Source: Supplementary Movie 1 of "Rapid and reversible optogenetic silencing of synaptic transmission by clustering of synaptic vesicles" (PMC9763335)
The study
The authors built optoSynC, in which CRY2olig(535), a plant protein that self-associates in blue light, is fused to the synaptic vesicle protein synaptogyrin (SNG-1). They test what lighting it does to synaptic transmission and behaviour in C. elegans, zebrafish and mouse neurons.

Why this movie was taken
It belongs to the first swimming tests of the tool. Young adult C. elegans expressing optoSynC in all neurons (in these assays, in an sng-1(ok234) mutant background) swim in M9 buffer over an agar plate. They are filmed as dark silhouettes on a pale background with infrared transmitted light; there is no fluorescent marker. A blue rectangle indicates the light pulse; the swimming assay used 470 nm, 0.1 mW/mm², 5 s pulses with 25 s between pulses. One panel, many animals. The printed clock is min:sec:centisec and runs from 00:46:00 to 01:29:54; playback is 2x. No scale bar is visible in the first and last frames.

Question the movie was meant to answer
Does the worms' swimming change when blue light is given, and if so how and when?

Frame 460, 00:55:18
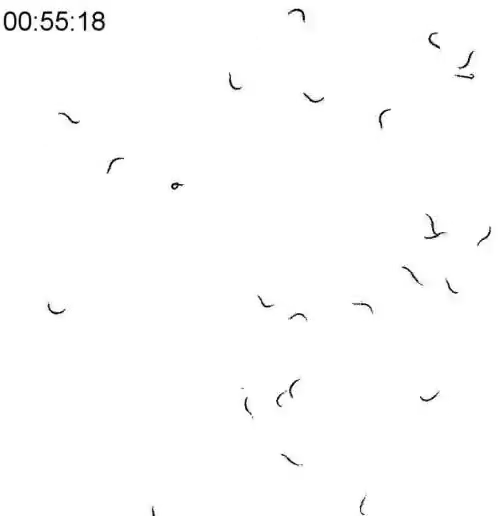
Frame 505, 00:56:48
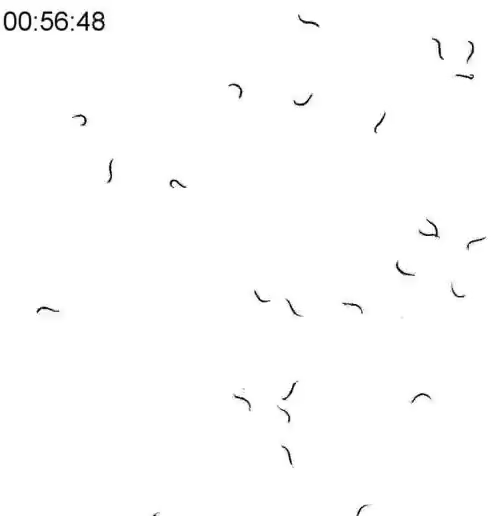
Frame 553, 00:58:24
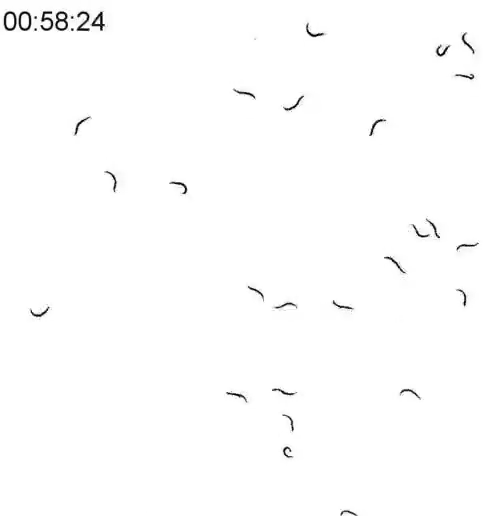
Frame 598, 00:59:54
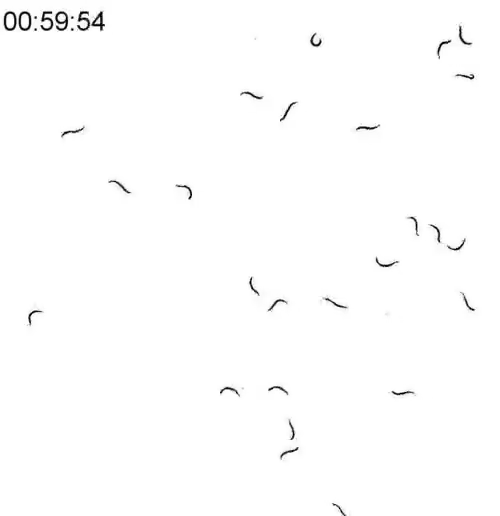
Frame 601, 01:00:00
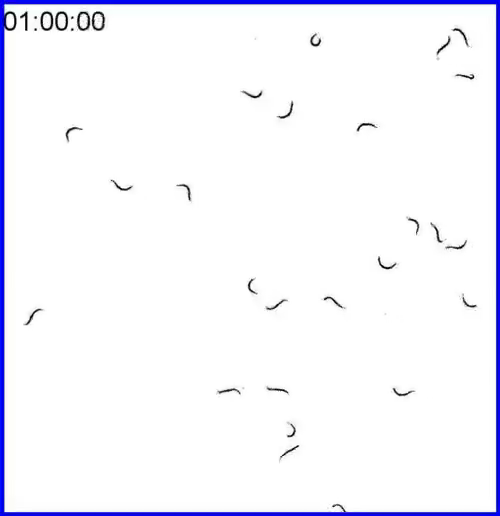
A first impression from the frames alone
Worms may lose progress per body-bend cycle, not only pace. In the last 6 s before light, 14 of 20 tracked worms moved more than a body length at about 1.5 cycles/s, or about nine cycles each. In the 25 s after light none of 21 did, yet the noted rates (about 0.75 falling to 0.5, then 0.4, then 0.3 cycles/s) also add up to roughly nine cycles. Bends stay deep, and the sheets show animals keeping almost the same positions from 01:05 to 01:29:54. Near the low Reynolds number of a swimming worm, net travel depends mainly on the sequence of shapes and much less on speed, so slowing alone should not remove displacement at equal cycle number. The inference is that head-to-tail propagation is degraded: bends become standing, fragmented, or alternate between forward and backward waves. Synaptic coupling between motor circuit segments would then fail along with the rhythm.

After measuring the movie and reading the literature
Silenced swimmers bend the head, less the tail
After a light pulse that clusters synaptic vesicles, 19 of 20 measured swimming worms bent the rear body less relative to the front, though bends still began at the head, and 17-18 of 20 moved less far per bending cycle; what links the two is untested.

Three things to say first. No unlit or non-expressing swimmers were available, so the cause is untested. The crawling movie does not repeat the pattern at population level. And a drag model run on recorded shapes does not predict the lost progress.

A swimming worm sends bends from head to tail. The first reader noticed that after light animals bent about as many times in 25 s as in the 6 s before, yet hardly moved, and proposed that the travelling wave had broken down.

The observation holds, in moderate form. Median head-bend counts were 8.4 and 7.7; 16 of 25 versus 0 of 23 tracks moved over a body length, or 15 versus 2 of 22 by a second estimator. Advance along the body per cycle fell from 0.158 to 0.102 body lengths, lower in 18 of 20 worms. Most lost speed is still slowing: about five-fold of nine. Net displacement per cycle late in the record (72-90 s) is not significantly lower (12 of 20).

The wave is not standing or alternating: it still starts at the head and runs backwards, rarely reversed. It reaches less far. The posterior/anterior bending ratio fell from about 0.8 to 0.38, lower in 19 of 20; it was below 0.5 in 14 of 20 late on, so six worms were not strongly confined. The change begins around the end of the pulse as anterior bends deepen. Synthetic worms show that the method resolves such ratios.

Does shorter reach cost progress? In the drag model, quieting only the posterior of pre-light shapes lowers advance in 21 of 21 animals, and restoring it after light raises advance in 19 of 20. Deeper anterior bends push the other way, so the changes cancel as recorded. The model also underestimates pre-light speed, and worms losing more reach did not lose more progress (rho 0.05). Reduced reach is therefore one plausible contributor, alongside fluid or surface effects.

Weakened relay along the motor circuit is inference. It fits reports that silencing B-type motor neurons often leaves the posterior motionless while the anterior moves (PMC3357435) and that AS neurons are needed for wave spread (PMC6173582). The source paper's main and supplementary swimming figures plot cycle rate only. Lit sng-1 and wild-type animals keep their rate, but their waveform is unreported.

What is new is a counted, timed instance under pan-neuronal vesicle clustering, not a principle. The deciding test is posture filming of unlit or non-expressing swimmers slowed to 0.3 Hz.

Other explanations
1. Slowing at unchanged waveform: excluded as the whole story (ratio falls in 19 of 20), but slowing is the larger share of lost travel. 3% as full explanation.
2. Cancelling forward/backward switches: backward path 0.001 vs forward 0.032 L/s after light. 5%. Turning may affect net but not body-axis advance.
3. Swim-to-crawl-like gait: for, slower, deeper, anterior wavelength 2.24 to 1.42 L. Against, crawlers keep 0.81, these swimmers fall to 0.38. Contributor 25%; whole 10%.
4. Speed-dependent hydrodynamics or settling on agar: untested; could explain the per-cycle loss the drag model misses. Contributor 40%.
5. Posterior failing simply because the animal is slow, whatever the cause: untested (needs slowed controls). 15%.
6. Blue light itself or sng-1 background: cycle rate unchanged in lit wild type and lit sng-1(ok234) at 1-2 min, but waveform was not measured there. 5%.
7. Tracking or resolution artefact: synthetic control passes. 3%.
8. Flow before light: stationary speck, divergent headings. 3%.

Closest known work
PMC3357435 (passages read), nearest: Arch silencing of B-type motor neurons; 'posterior half of the body was often motionless, while the anterior part of the body connected to the head moved'. Same split. Differs: hyperpolarisation of one class, not swimming-specific, scored by eye; its pan-neuronal line is described as paralysed.
PMC6173582 (passages read): AS inhibition blocks wave spread, with posture kymographs. Differs: one class, crawling.
PMC5780042 (passages read): local inhibition decouples head and tail; loss of B neurons paralyses the tail. Differs: local or ablation, tail often keeps its own rhythm.
PMC9763335 (source): rate only.
Left as new: counts and time course of reduced wave reach and of per-cycle advance under pan-neuronal vesicle clustering in swimming. Not opened: PMC8560089, PMC4277086, PMC4102393.

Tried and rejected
Standing or alternating waves: rejected. Bulk flow: rejected. Drag model as proof that shape explains the loss: failed as recorded, though posterior attenuation alone does lower predicted advance. Worm-by-worm link of reach to progress: none at 65-70, 70-80 or 80-90 s, none for change (rho 0.05). Movie 2 pooled: opposite tendency. Net displacement per cycle at 72-90 s: not significant (12 of 20). Whole-window posterior SD: unchanged. First synthetic script crashed, rerun in a check.

